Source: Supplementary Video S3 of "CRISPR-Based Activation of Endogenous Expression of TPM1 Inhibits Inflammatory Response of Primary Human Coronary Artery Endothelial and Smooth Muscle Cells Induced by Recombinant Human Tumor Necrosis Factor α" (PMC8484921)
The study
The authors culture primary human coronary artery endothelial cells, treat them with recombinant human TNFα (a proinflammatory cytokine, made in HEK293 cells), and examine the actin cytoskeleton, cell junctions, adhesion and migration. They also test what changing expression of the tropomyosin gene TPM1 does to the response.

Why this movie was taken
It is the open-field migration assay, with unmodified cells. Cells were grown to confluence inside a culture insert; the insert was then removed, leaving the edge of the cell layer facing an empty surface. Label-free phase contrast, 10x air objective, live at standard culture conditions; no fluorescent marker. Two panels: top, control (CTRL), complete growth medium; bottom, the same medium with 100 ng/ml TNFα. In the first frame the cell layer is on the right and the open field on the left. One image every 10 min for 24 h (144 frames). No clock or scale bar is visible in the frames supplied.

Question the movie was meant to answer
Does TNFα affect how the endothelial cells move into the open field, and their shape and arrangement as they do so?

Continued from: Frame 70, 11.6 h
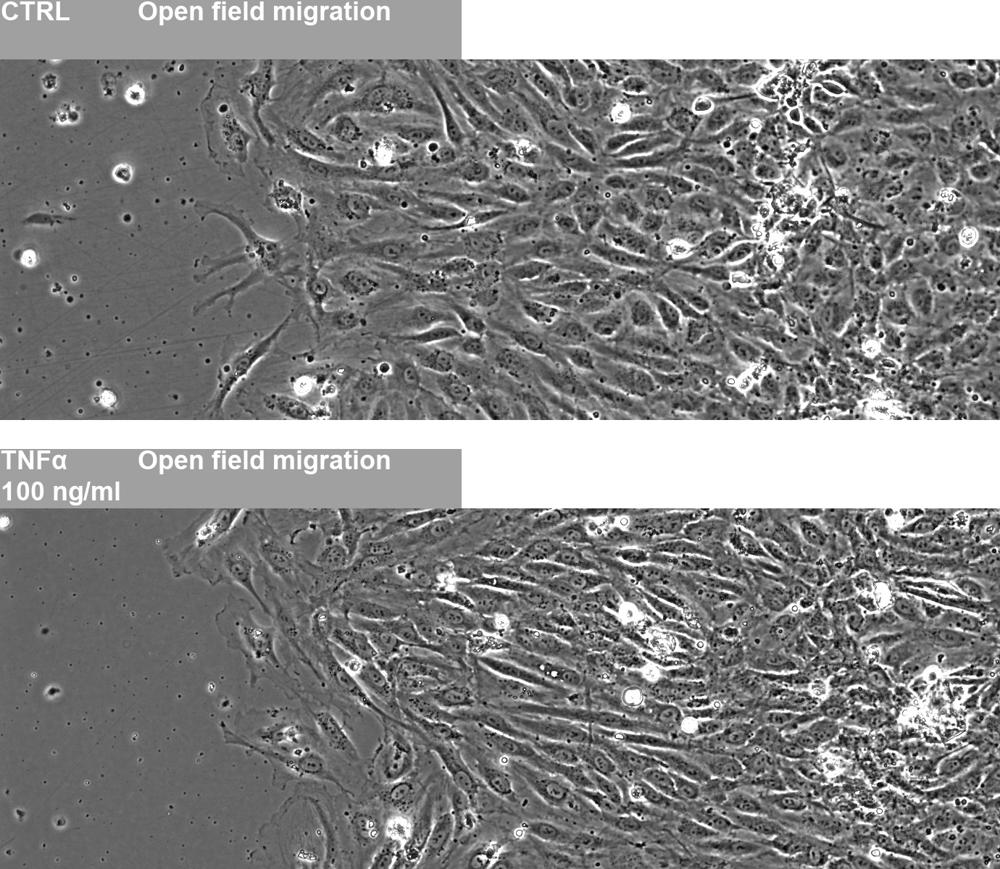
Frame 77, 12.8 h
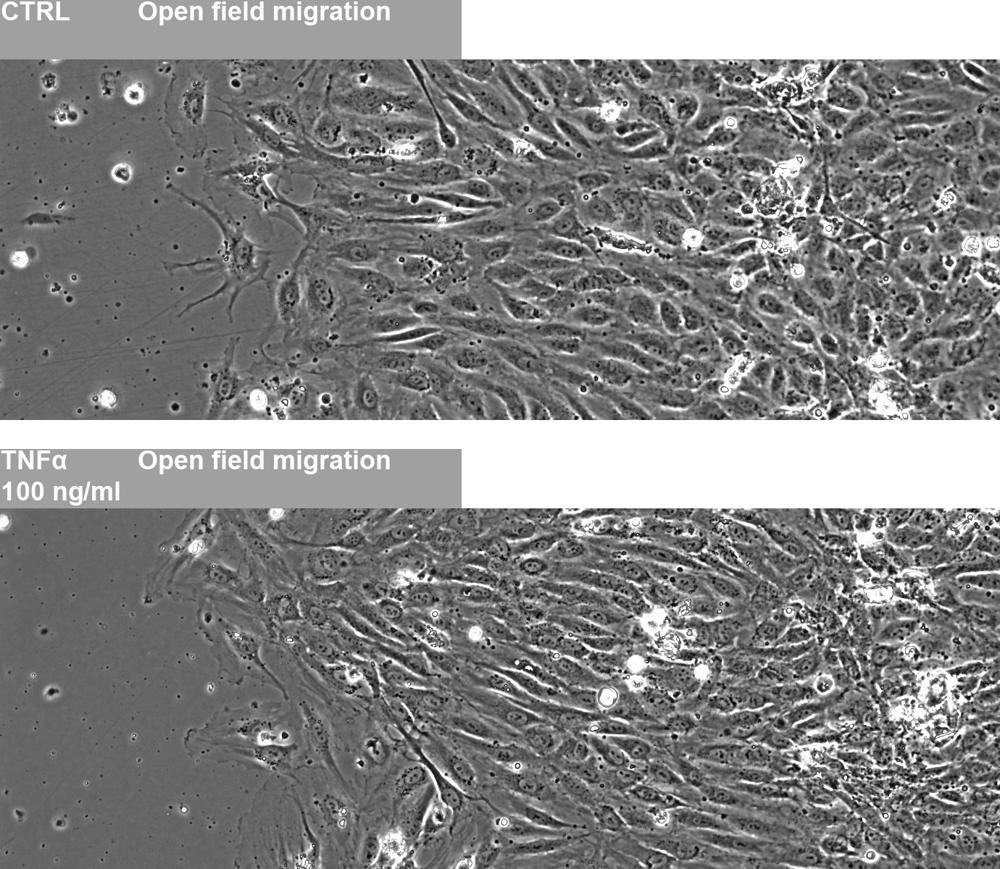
Protrusion is now winning over cohesion at the control edge. The branched cell keeps its forward arms anchored while its body moves up and its rear retracts, until a narrow gap separates it from the sheet. No bridge is visible, though a very thin lamella could be missed. Its followers do not leave the edge open: cells behind it spread toward the gap. A long spindle cell farther along the margin shortens and broadens, probably by releasing its rear adhesions, and another front cell has moved well ahead of its neighbours.

TNFα edge cells advance by a similar distance, as a looser row of broad lamellae trailing thin tails. Behind them, slender followers tighten into an oblique strand, consistent with tension along their long axes, while the dense parallel array persists. Loosening in control again argues against TNFα being required for it.

Deep in the TNFα layer, a bright cell rounds up between 11.9 and 12.1 h and remains round: possibly mitosis, possibly dying.

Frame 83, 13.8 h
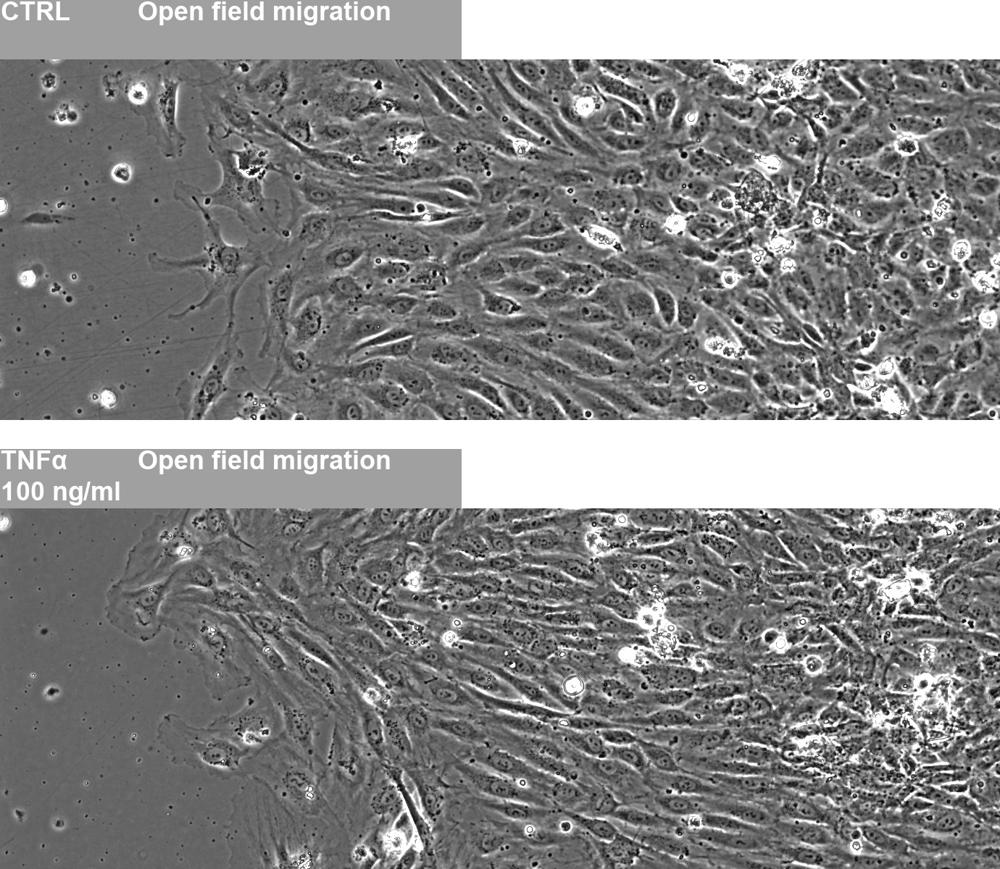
Control edge cells close ranks around one leader while losing contact with another. The branched cell has nearly stalled: its forward arms lengthen only slightly while its body stays put. The cell on one side spreads lamella into the recess, one on the other side extends a long process toward its arm, and followers spread up to its rear, so the gap seen at 12.8 h has almost closed. Farther along the margin the outermost cell goes the other way: a stretched process still joins it to its neighbour at 13.4 h, but by 13.6 h that link is gone and it stands apart. Edge contacts therefore re-form at one place while they give way at another, though phase contrast cannot show VE-cadherin junctions.

In TNFα, a narrow pointed front broadens from about 13.3 h into a wide lamella and advances farthest, with slender followers curving in a continuous stream behind it. Its traction, transmitted through cell contacts, probably orients them. Other TNFα edge cells gain less, so this small lead remains local. The oblique strand steepens and shortens, suggesting contraction or shifting pull, while the parallel array persists.

Deep in TNFα, another cell rounds up around 13.3 h as a nearby bright one shrinks by 13.4 h, without recognisable daughters; division or death remains unresolved.

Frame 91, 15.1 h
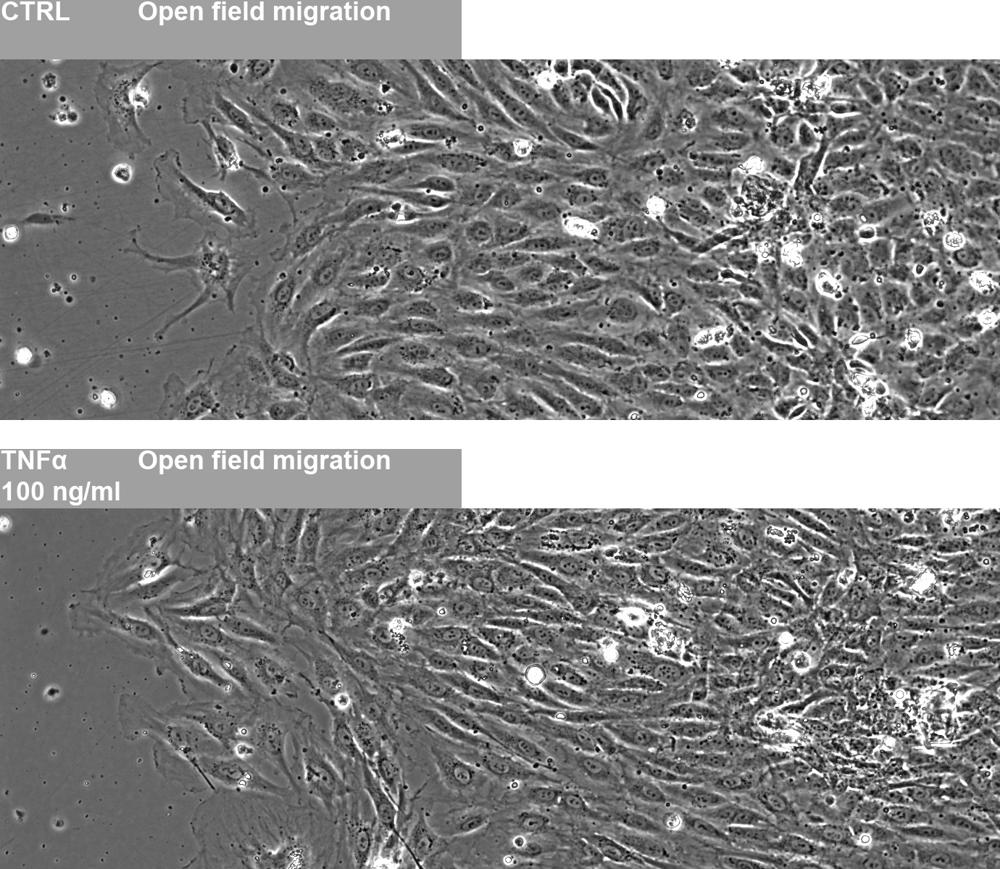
Control edge cells are now dispersing, so the closing of ranks at 13.8 h did not last. The thin process reaching the branched cell from one side is lost by 14.3 h, and the neighbour on its other side first withdraws its lamella, then by 15.1 h elongates into the field without visible sheet contact. The branched cell still creeps forward, while the sheet directly behind barely gains ground. These contacts were probably too weak to resist opposing traction.

TNFα edge cells advance farther here, still only locally. The wide leading lamella narrows into a pointed tip from about 14.4 h, and its followers separate into a fan of slender cells with thin spread areas between them. They probably remain linked, but the earlier compact stream has loosened. Behind them the parallel array persists, and one rider advances about as far as the tip.

Deep in TNFα, a rounded cell shrinks by 14.3 h to a small bright body without visible daughters, favouring death over division.

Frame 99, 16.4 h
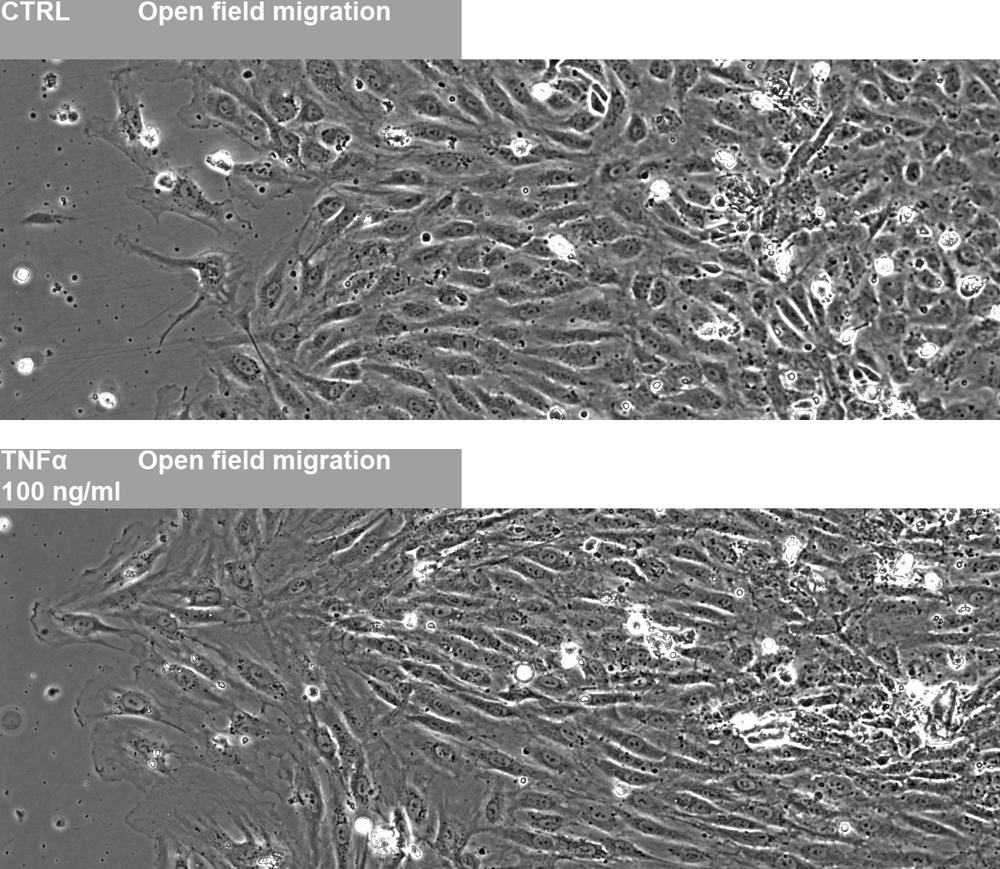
Front cells under TNFα now keep advancing while much of the control edge stalls, so the lead I called local at 15.1 h spans several cells. The pointed TNFα leader brings its body forward even more than its tip, and two cells beside it push out wide lamellae and move ahead by a similar distance. Slender followers and thin spread areas still appear to link them to the parallel array, so traction is probably shared. One field and uneven edges still limit any claim about speed.

In control, protrusion is poorly converted into sheet movement. A granular edge cell contracts by 15.6 h and then rounds up, without visible daughters: death, detachment or mitosis. The detached neighbour narrows to a spindle by 15.8 h, then re-spreads; after 15.9 h a rounded body from the field lies drawn back against it, suggesting it pulled a loosely attached cell. The branched cell barely moves, but a slender process now reaches its rear from the sheet.

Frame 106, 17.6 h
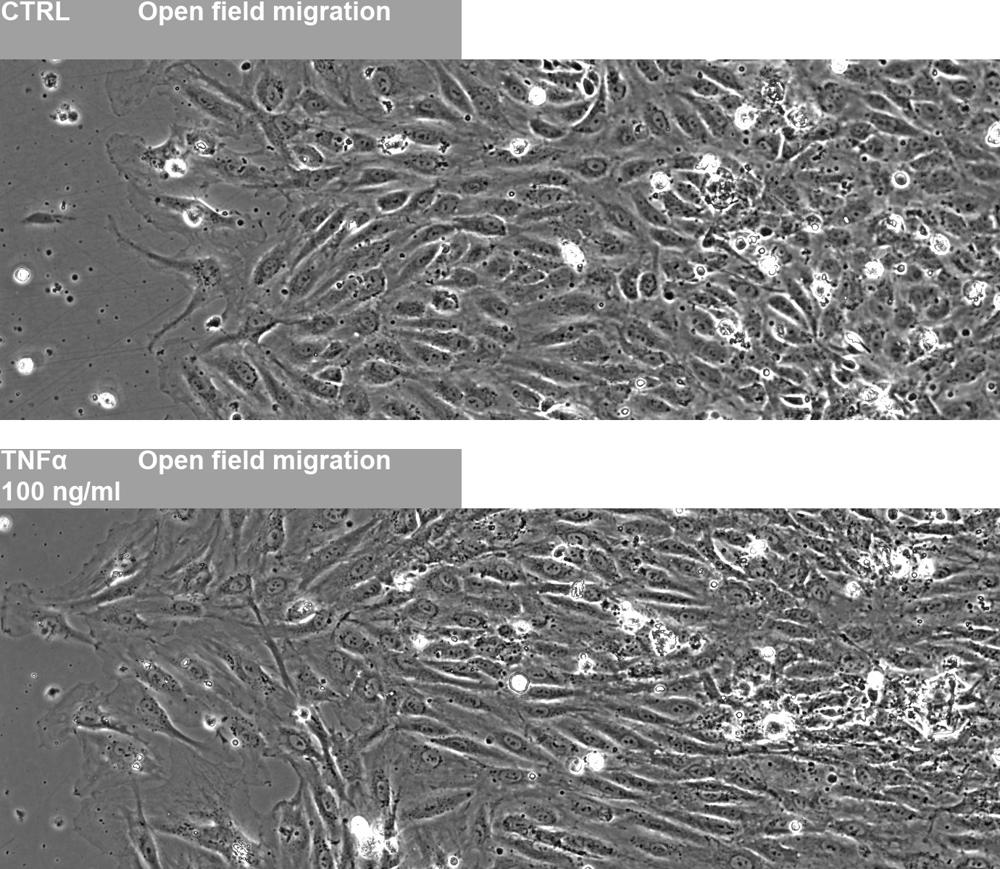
Control edge cells are regaining contact, so the dispersal seen at 15.1 h again looks reversible. The outermost detached cells hold position or draw back slightly while followers come up beside and behind them. Lamella now fills much of the space behind the branched cell, whose body barely moves, and spreading cells on either side narrow the recesses. The outer edge itself has hardly gained ground since 15.1 h; what the control sheet wins is the space behind its leaders. The rounded edge cell is no longer a bright body by 16.6 h; re-spreading and detachment both fit.

The TNFα leader keeps a narrow front until about 17.3 h, then opens a wide lamella, probably renewed branched-actin protrusion. Neighbouring lobes also advance, but thin or bare areas widen among their followers, and by 17.6 h a taut strand crosses behind them, suggesting tension across strained contacts. TNFα still leads, with the more uniform parallel array behind.

Deep in TNFα, one slender strand thins by 17.1 h and then fades, and a clump compacts; a control focus compacts too.

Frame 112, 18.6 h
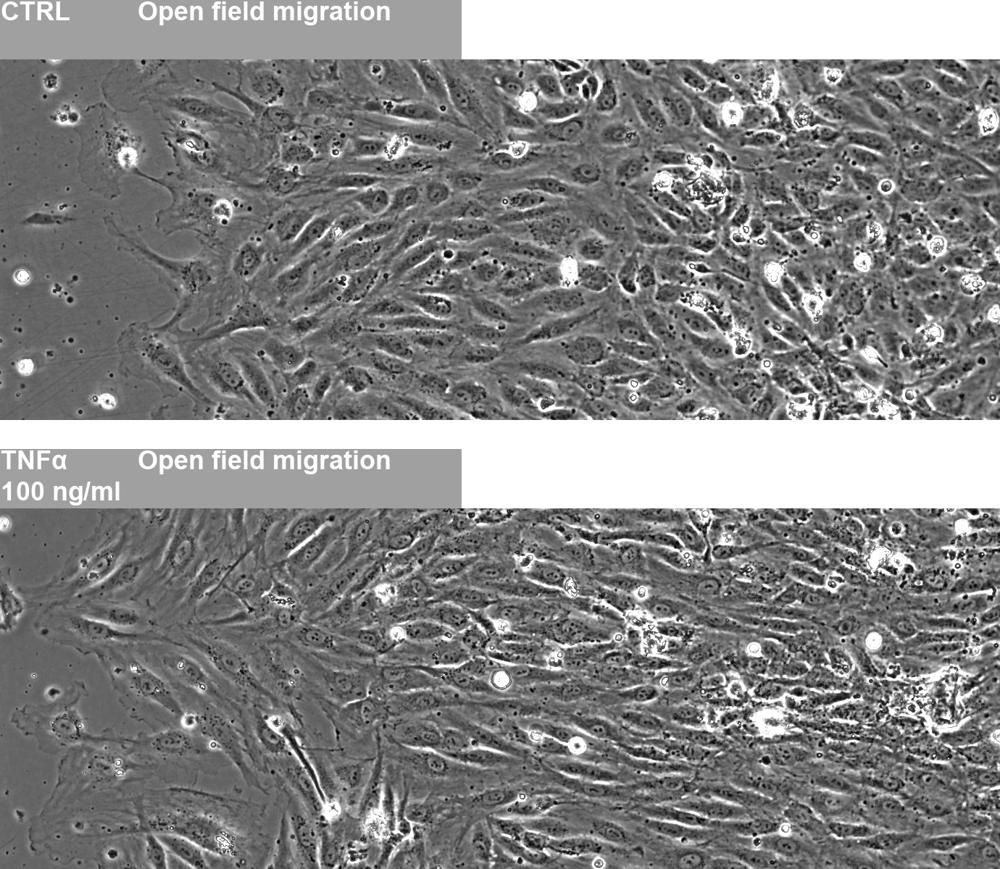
Both edges are still advancing, but TNFα leaders now strain their links to the cells behind. The foremost one retracts into a compact body by 18.1 h and reaches the limit of view, while its followers form a new pointed front with at most a thin process still joining them. Probably its rear adhesions released and its contacts with them stretched. From here the field cuts off its advance, so the TNFα lead is harder to measure. Neighbouring lobes push forward, yet open spaces persist behind them. The taut strand seen at 17.6 h shortens, suggesting tension release, while by 18.5 h another long, bright tail stands out near the clump. The deep parallel array remains.

In control, the branched cell loses reach on one side as a neighbour spreads lamella there and passes its body. On its other side, one cell advances trailing a tapered tail while the adjacent one draws back. Contact recovery since 17.6 h is therefore again partial, with edge cells repeatedly swapping the lead.

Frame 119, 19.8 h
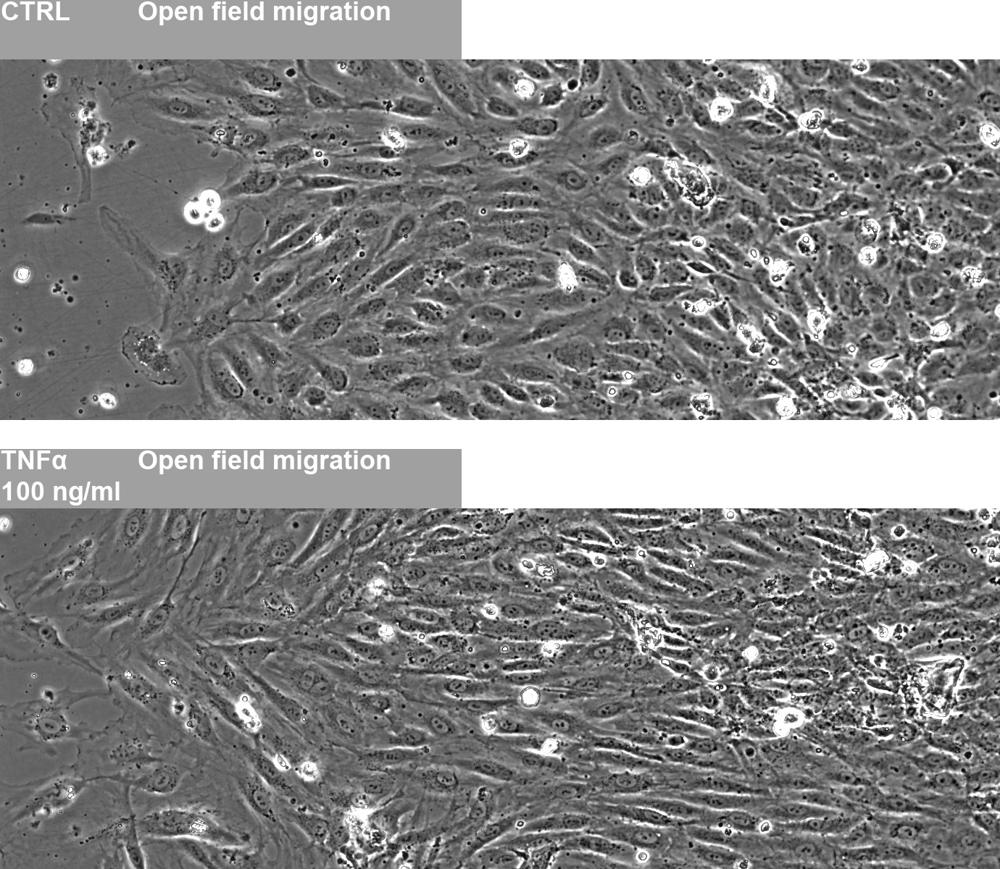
Control edge cells are losing cohesion at several points, and two of them round up, probably to divide. The outermost cell stays tied to a neighbour by a thinning process until at least 19.5 h, while that neighbour rounds up; by 19.8 h no link is visible and a wide bay separates the cell from the sheet. Where the neighbour rounded, a large bright body at 19.6 h gives way to four small ones by 19.8 h. Fragmentation by death, or division beside the two bodies it already carried, would both fit. A second edge cell becomes a sphere by 19.5 h, pinches into two blebbing lobes at 19.6 h, then flattens by 19.8 h within one outline holding two granular zones. Late mitosis is the best reading, but separate daughters are not resolved. The branched cell regains ground, extending one long arm with a neighbour beside it.

Under TNFα, the slender bright tail noted at 18.6 h does more than retract: it turns beaded at 19.3 h and by 19.5 h has collapsed into a granular, refractile mass at its front and a small body at its rear. Such fragmentation suggests a dying cell or one torn from the substrate. Slender followers then stream obliquely into the open spaces, partly closing them, so these strained links did not halt collective advance. The lead persists, but leaders are now at the field limit.

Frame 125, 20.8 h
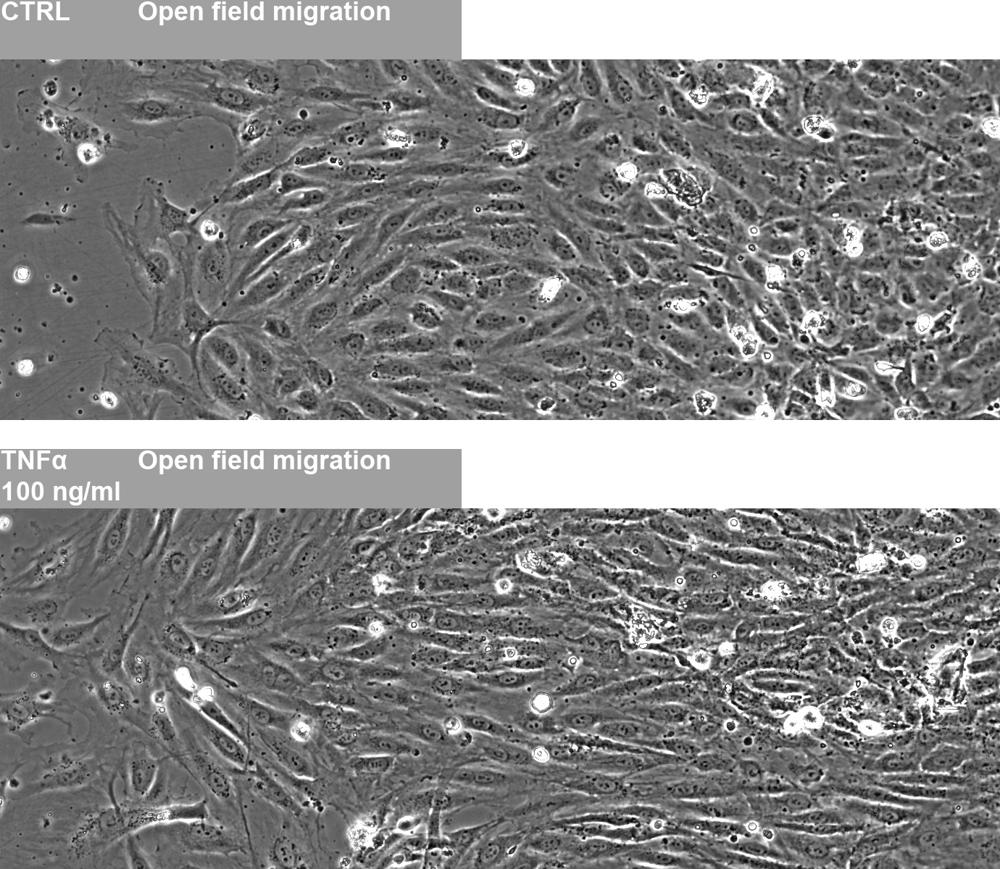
Control edge cells are refilling ground lost at 19.8 h, and one source of new cells is probably division. The four bright bodies beside the bay give way by 20.0 h to two dark, spiky cells that spread apart, leaving one bright body. By 20.8 h one has flattened into the field beside the branched cell, while the other has moved toward the sheet edge. Such rapid re-spreading fits two daughters re-forming adhesions after mitosis and argues against the fragmentation I offered. The second cell, which pinched at 19.6 h, keeps spreading within a single outline, so its cleavage may have been incomplete. The outermost cell withdraws its tail as a sheet cell's lamella advances close to it.

Under TNFα, slender followers still converge on a focus behind the leaders. The refractile mass left there at 19.5 h stays bright and two-lobed without re-spreading, which favours death or detachment over mitosis; it is carried toward the focus, and by 20.6 h a slender, contracted-looking cell lies tightly against it. The parallel array persists. Deep within it a cell rounds up by 20.3 h, then turns irregular without visible daughters, favouring death. With its leaders at the field limit, further TNFα advance cannot be judged.

